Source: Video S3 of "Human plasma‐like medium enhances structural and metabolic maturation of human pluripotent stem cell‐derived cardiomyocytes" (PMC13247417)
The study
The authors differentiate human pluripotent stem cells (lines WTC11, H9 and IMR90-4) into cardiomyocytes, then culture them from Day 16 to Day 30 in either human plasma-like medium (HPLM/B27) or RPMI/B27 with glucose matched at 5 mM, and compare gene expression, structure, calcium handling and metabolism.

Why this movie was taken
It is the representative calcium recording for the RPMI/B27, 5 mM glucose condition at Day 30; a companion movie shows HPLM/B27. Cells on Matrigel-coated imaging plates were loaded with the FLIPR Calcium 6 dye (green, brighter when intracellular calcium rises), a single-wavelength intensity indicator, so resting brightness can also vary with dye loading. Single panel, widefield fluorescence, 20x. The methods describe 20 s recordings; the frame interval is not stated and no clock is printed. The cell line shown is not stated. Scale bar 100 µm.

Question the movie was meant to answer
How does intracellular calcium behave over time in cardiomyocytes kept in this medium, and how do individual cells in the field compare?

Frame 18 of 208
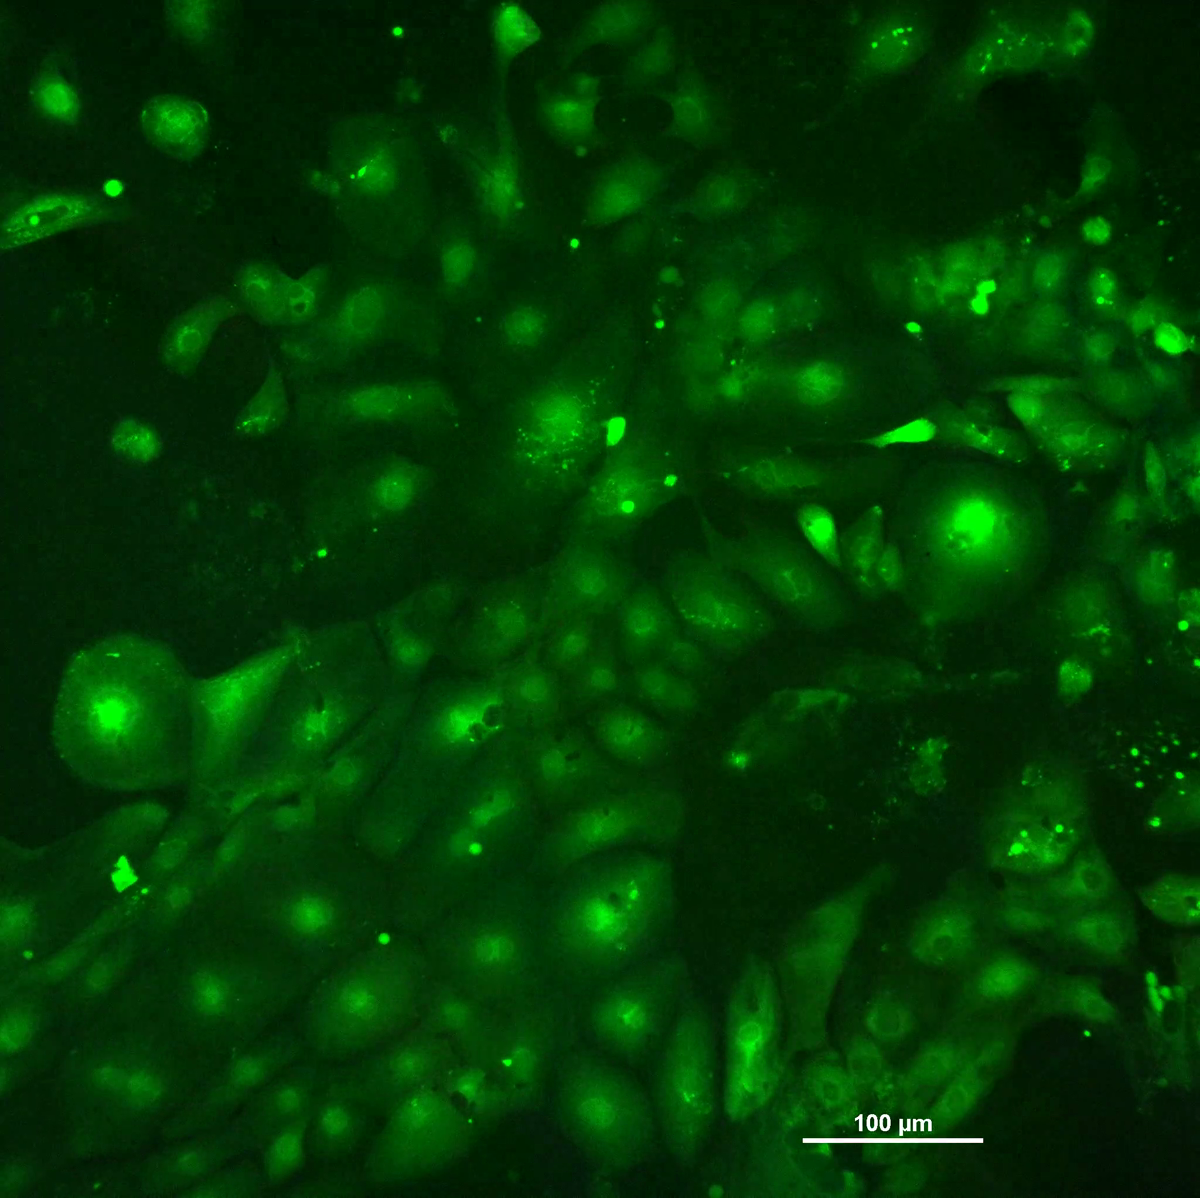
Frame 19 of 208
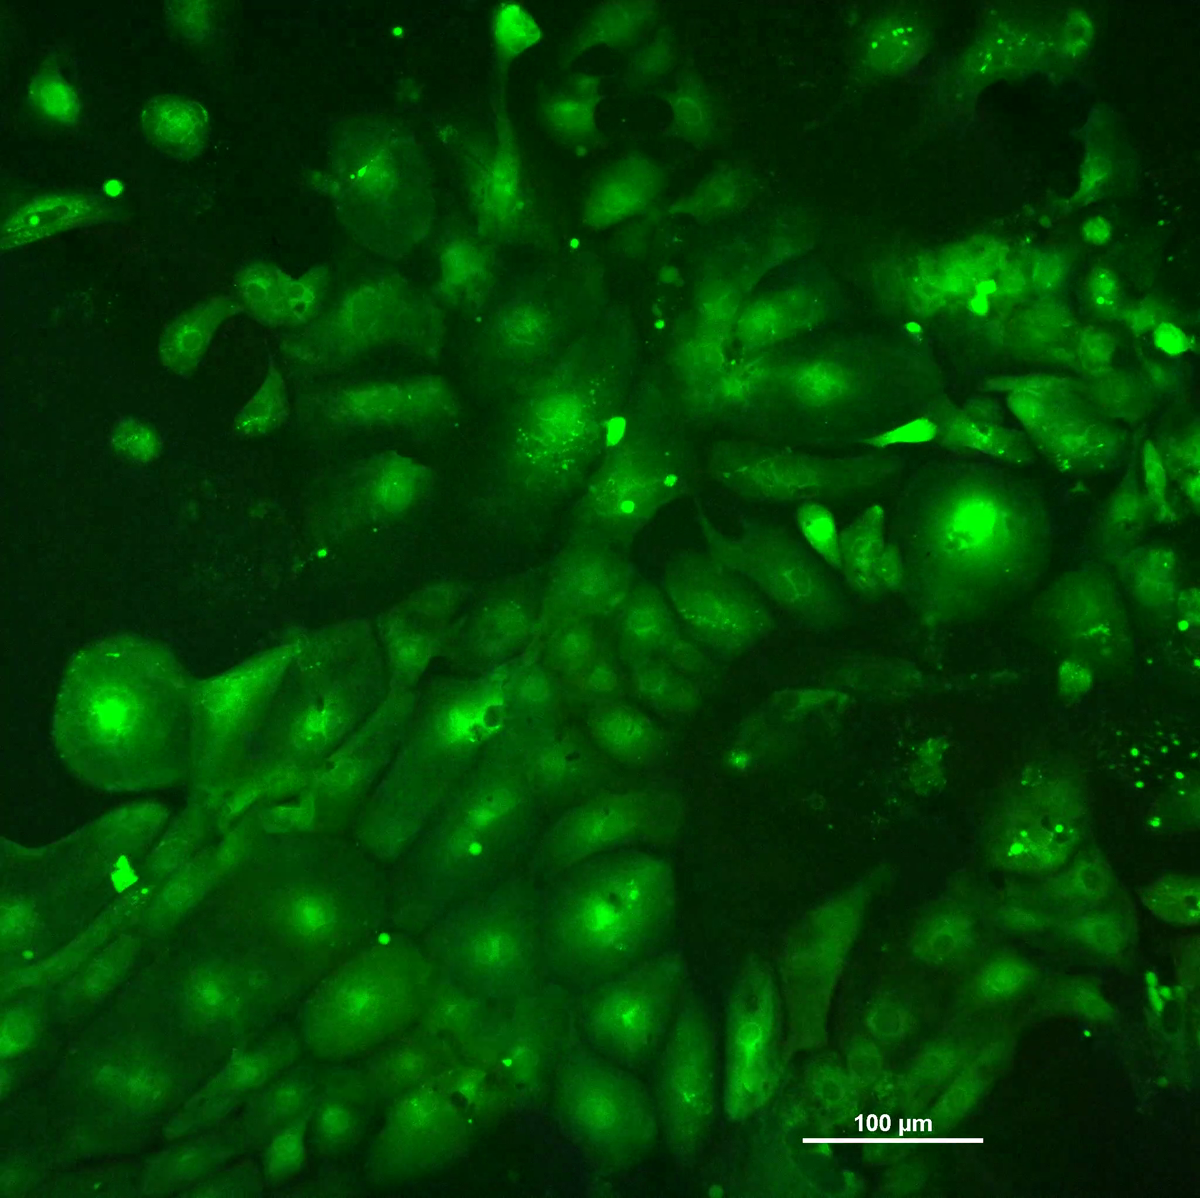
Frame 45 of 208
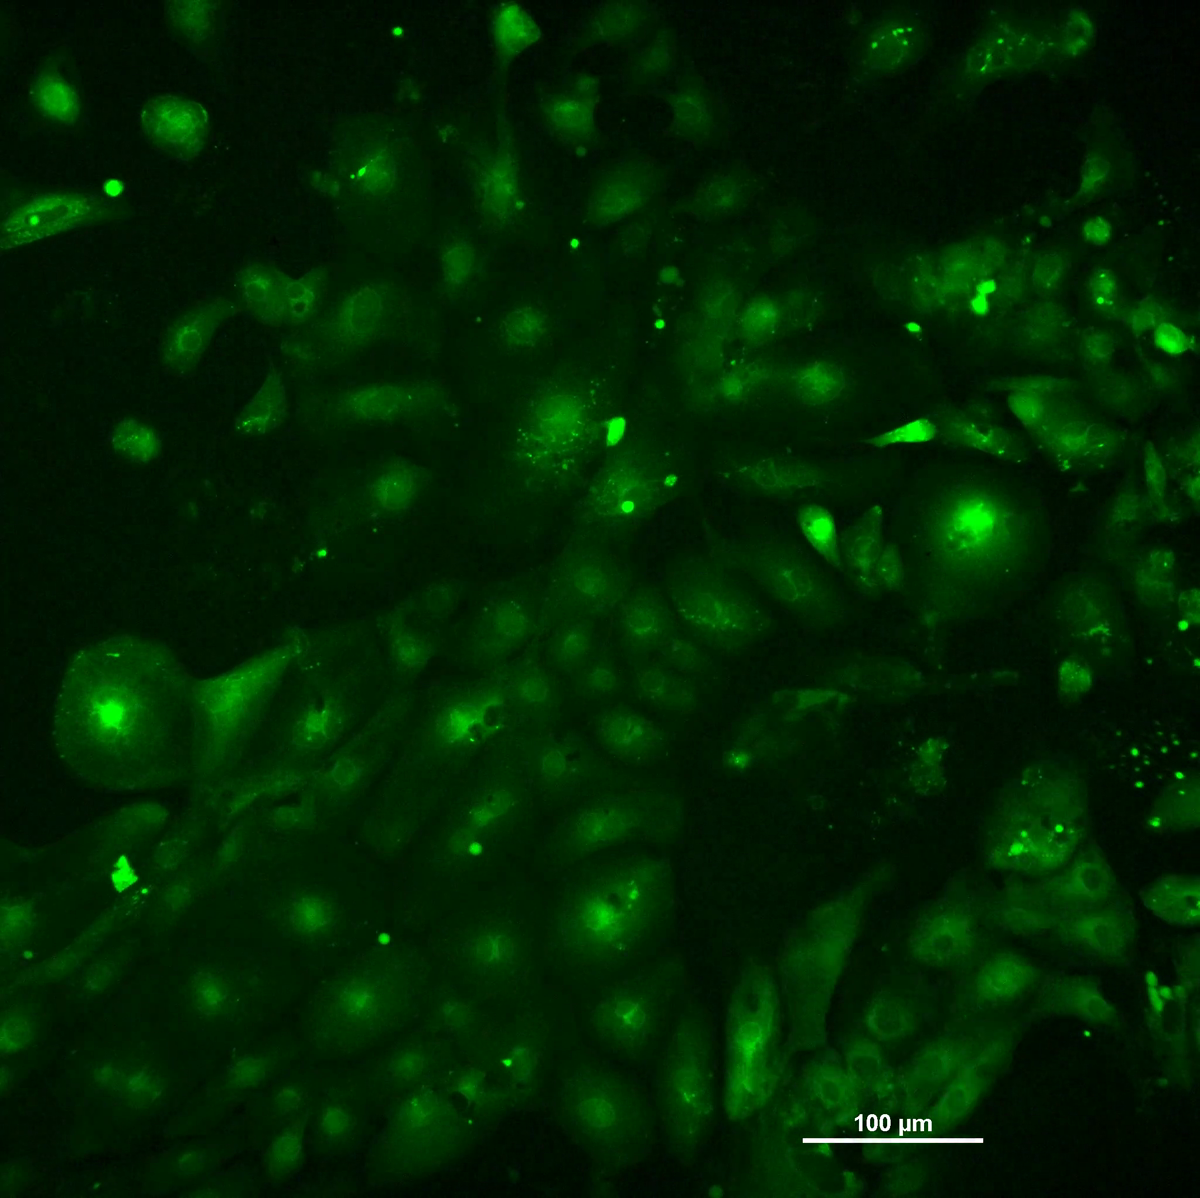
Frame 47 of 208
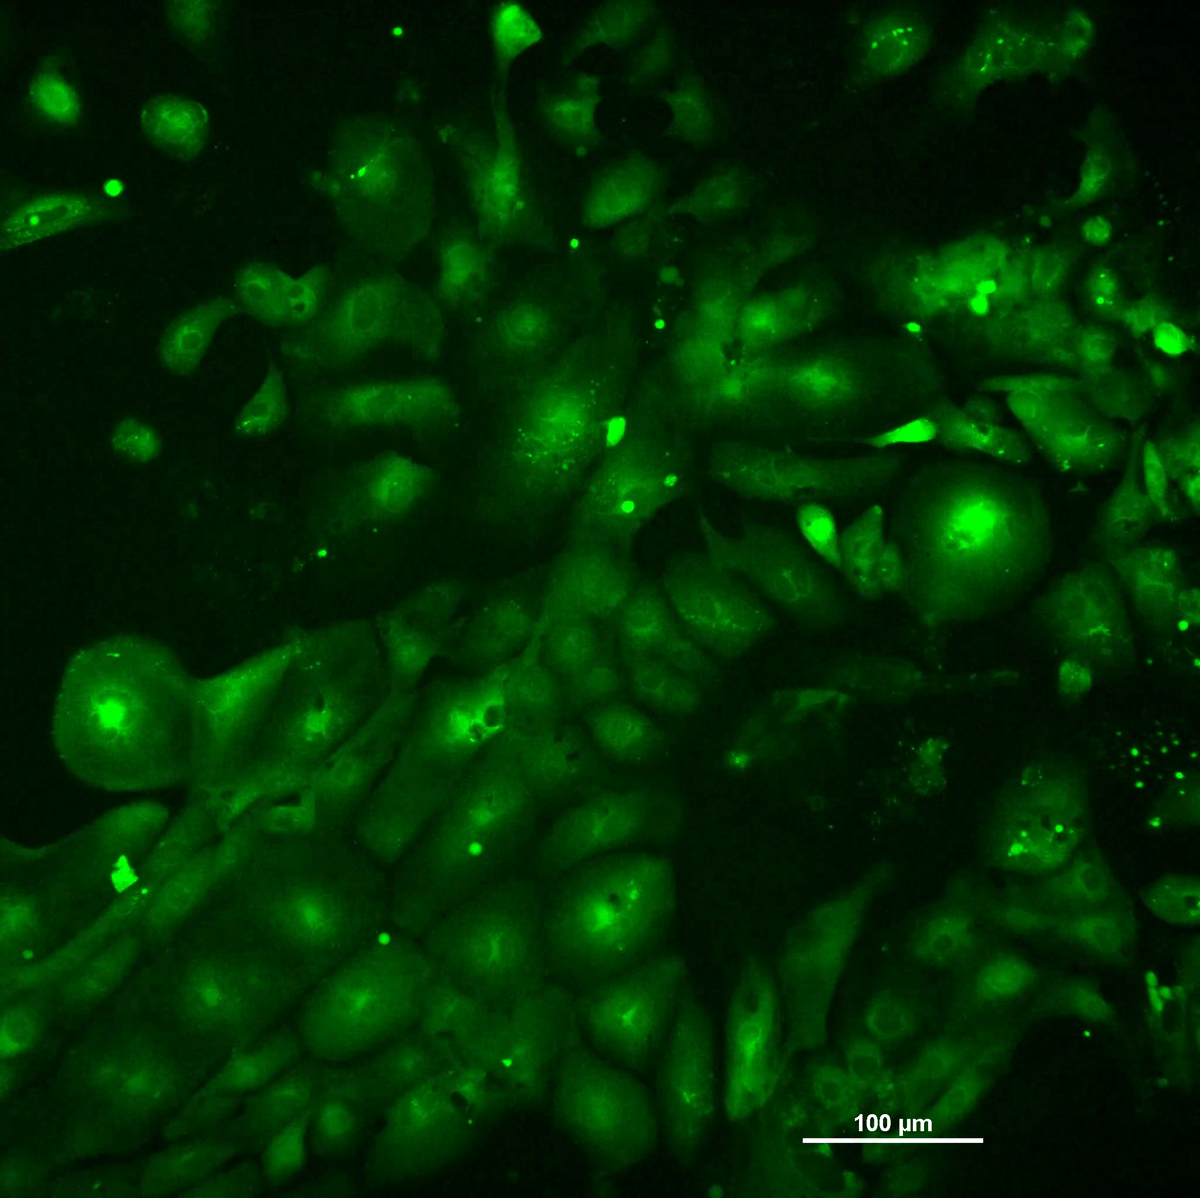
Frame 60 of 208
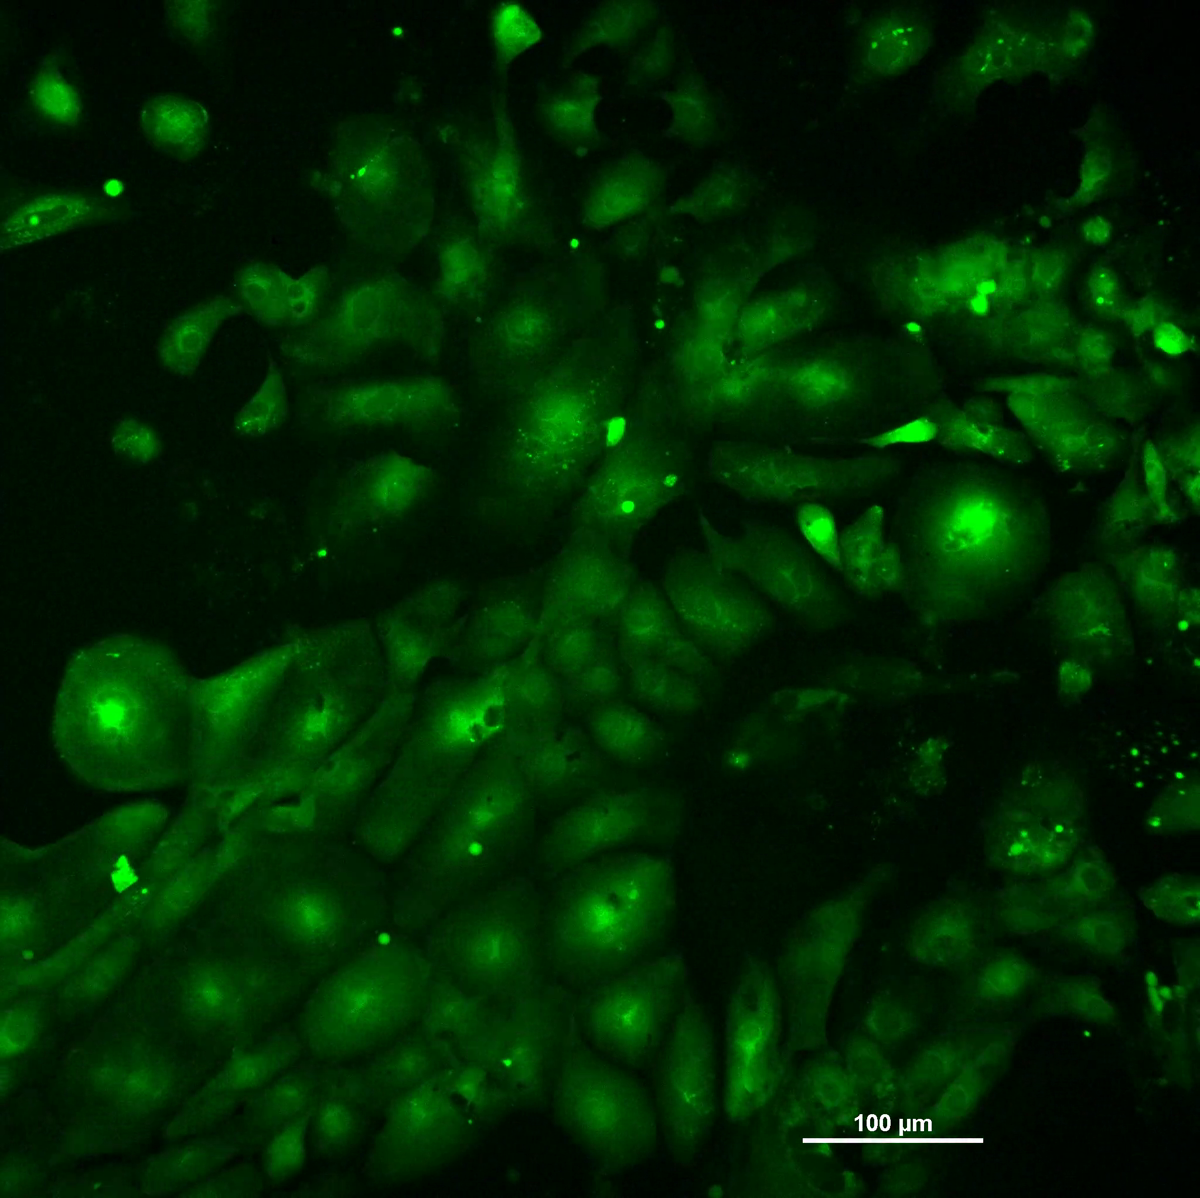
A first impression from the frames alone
The coupled group switches partway from dropping every second mid-interval beat to keeping every one, so its mean rate rises during the recording. Frames: sheet upstrokes are at 5, 19, 46, 60, 73, 100, 113, 126, 141, 153, 169, 180, 192 and 205. Relative to the cluster-led beats (19, 46, 73, 100, 126, 153, 180), the mid-interval beat is absent after 19, present after 46, absent after 73, present after 100, and then present in every cycle. From 5 to 113 the mean interval is 18 frames; from 113 to 205 it is about 13, although the cluster-led spacing barely changes. The rhythm is therefore not randomly irregular: its early part alternates by cycle, then it changes state. After the switch, paired intervals of 15+12 and 16+11 keep a sum of 27. Inference: a period-doubled response (2:1 exit or capture of a second impulse) may give way to 1:1, perhaps because excitability rises under continuous illumination or calcium loading. The early pattern rests on only two absent beats, so chance remains possible.

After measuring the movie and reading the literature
Two early sites in a sheet; beats skip twice
A sheet of lab-grown human heart cells missed two beats early in one recording, each time when a small early-firing cell also stayed silent, but two misses in one movie are too few to show that the rhythm changed state.

The first reader's timings hold. The group beats 14 times at the stated frames, and in 2 cycles, after frames 19 and 73, the midway beat is missing. A separate cell at the right edge keeps ticking every 7-9 frames through both gaps, so no frames were lost. Bleaching is strong, but late beats remain large.

The claimed change of state is not shown. Counting the beat at frame 5, the midway beat is present, absent, present, absent, then present four times. A changepoint permutation test gives p = 0.098, the interval trend p = 0.055, and both absences fall in the first half of eight cycles in 6 of 28 arrangements. Three other movies show no skips, but none is a second RPMI calcium field.

A second early site is seen. An upper-left cell, UL1, precedes the sheet in 11 of 14 beats (surrogate p = 0.015) and in 6 of 6 midway beats (p = 0.006, subset chosen afterwards). In both gaps it does not fire: changes of at most 1.4 grey levels against 12-15. So the visible early site was silent, rather than its impulse being blocked on the way into the sheet. The lower-right cluster leads the sheet in the 7 named beats, 26.7 +/- 0.3 frames apart, and in 4 of 4 cycles an intervening beat hardly shifted it.

Several results weaken this. UL1 looks detached from the sheet. It rises before or with the cluster in 3 of 7 cluster-led beats, so both may follow a source outside the field. The beat due at frame 204.4 came on time without a cluster lead. The midway beats fall at nearly the same phase, so the reset test is narrow.

My best reading, at about 0.55, is that the faster site or its upstream source paused twice and the slower cluster ended the pauses. Upstream block outside the field remains at about 0.25. A light or calcium effect has little support: the edge cell slows from 7 to 9 frames in the same light, although another cell, UL2, shortens unevenly. Cause is untested.

The paper uses this movie for transient amplitude and kinetics, and I found no intervals or leading sites in Figures 3 and 4, the supplement text or keyword searches of the text. The nearest work, PMC9541716, shows long pauses and switching sites in mouse cultures; PMC8920264 shows moving pacemakers in stem cell-derived cultures. What remains new is one example of a familiar behaviour.

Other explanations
1. Off-field source with exit block or 2:1 response upstream of both sites, about 0.25. For: gaps are about twice the short interval; UL1 and cluster rise nearly together in 3 of 7 cluster-led beats. Against: no partial event was seen in group regions mid-gap. Needed: a wider field; cannot be run.

2. Change of state driven by light or calcium loading, about 0.08. For: continuous light, both skips early, trend p = 0.055. Against: changepoint p = 0.098; the edge cell slows from 7 to 9 frames in the same light; S4 does not accelerate. UL2 shortens unevenly (23, 25, 21, 18, 21, 24, 21, 18), which mildly favours it. Needed: lamp change; cannot be run.

3. The fast edge cell drives the mid-interval beats, about 0.04. It leads 4 of 6 (expected 2.7, p = 0.25) and 8 of 14 overall (p = 0.18), and fires in both gaps with no group beat.

4. Frame loss or display fault: rejected by the edge cell's unbroken rhythm.

Random timing of the two pauses is not a separate cause: it is compatible with the best reading and with rival 1, and the tests do not reject it.

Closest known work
Nearest, PMC9541716 (opened, passages): mouse ventricular monolayers on electrode arrays show irregular intervals, long pauses and frequent switching of the site of origin; a second region takes over when the first slows. Same: leading site changes with long intervals. Different: species, method, no paired intervals around a regular slow focus.
PMC8920264 (opened, passages): pacemaker translocations in stem cell-derived cardiomyocyte cultures. Same: unstable leading site. Different: no skipped mid-interval beats in the passages read.
PMC12900431 (opened, passages): phase resetting in human stem cell-derived spheroids, with two-pacemaker modulated parasystole, 2:1 locking and blocked beats modelled for patient ECGs. Different: no spontaneous competing sites in a sheet.
PMC6773847 (abstract only): beat rate variability in human ESC/iPSC cardiomyocytes.
Left as new: only the particular pattern in this one movie.

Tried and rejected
- Frame loss as the cause of gaps: rejected by the edge cell.
- Bleaching hiding beats: rejected, sheet rises stay large.
- Edge cell or UL2 as driver: group phase R = 0.22 and 0.11 against 0.90 for UL1; edge lead not above chance.
- Blocked or partial group event mid-gap: none in region traces or difference maps. The whole-field search was swamped by a compression or background step at frames 80-85, so it is uninformative there. A similar search finds UL1 before real beats.
- My first draft said the cluster led independently of UL1; the direct comparison weakened this (3 of 7 beats), and I lowered the probability.
- Literature: seven searches found no exact match in titles and abstracts.

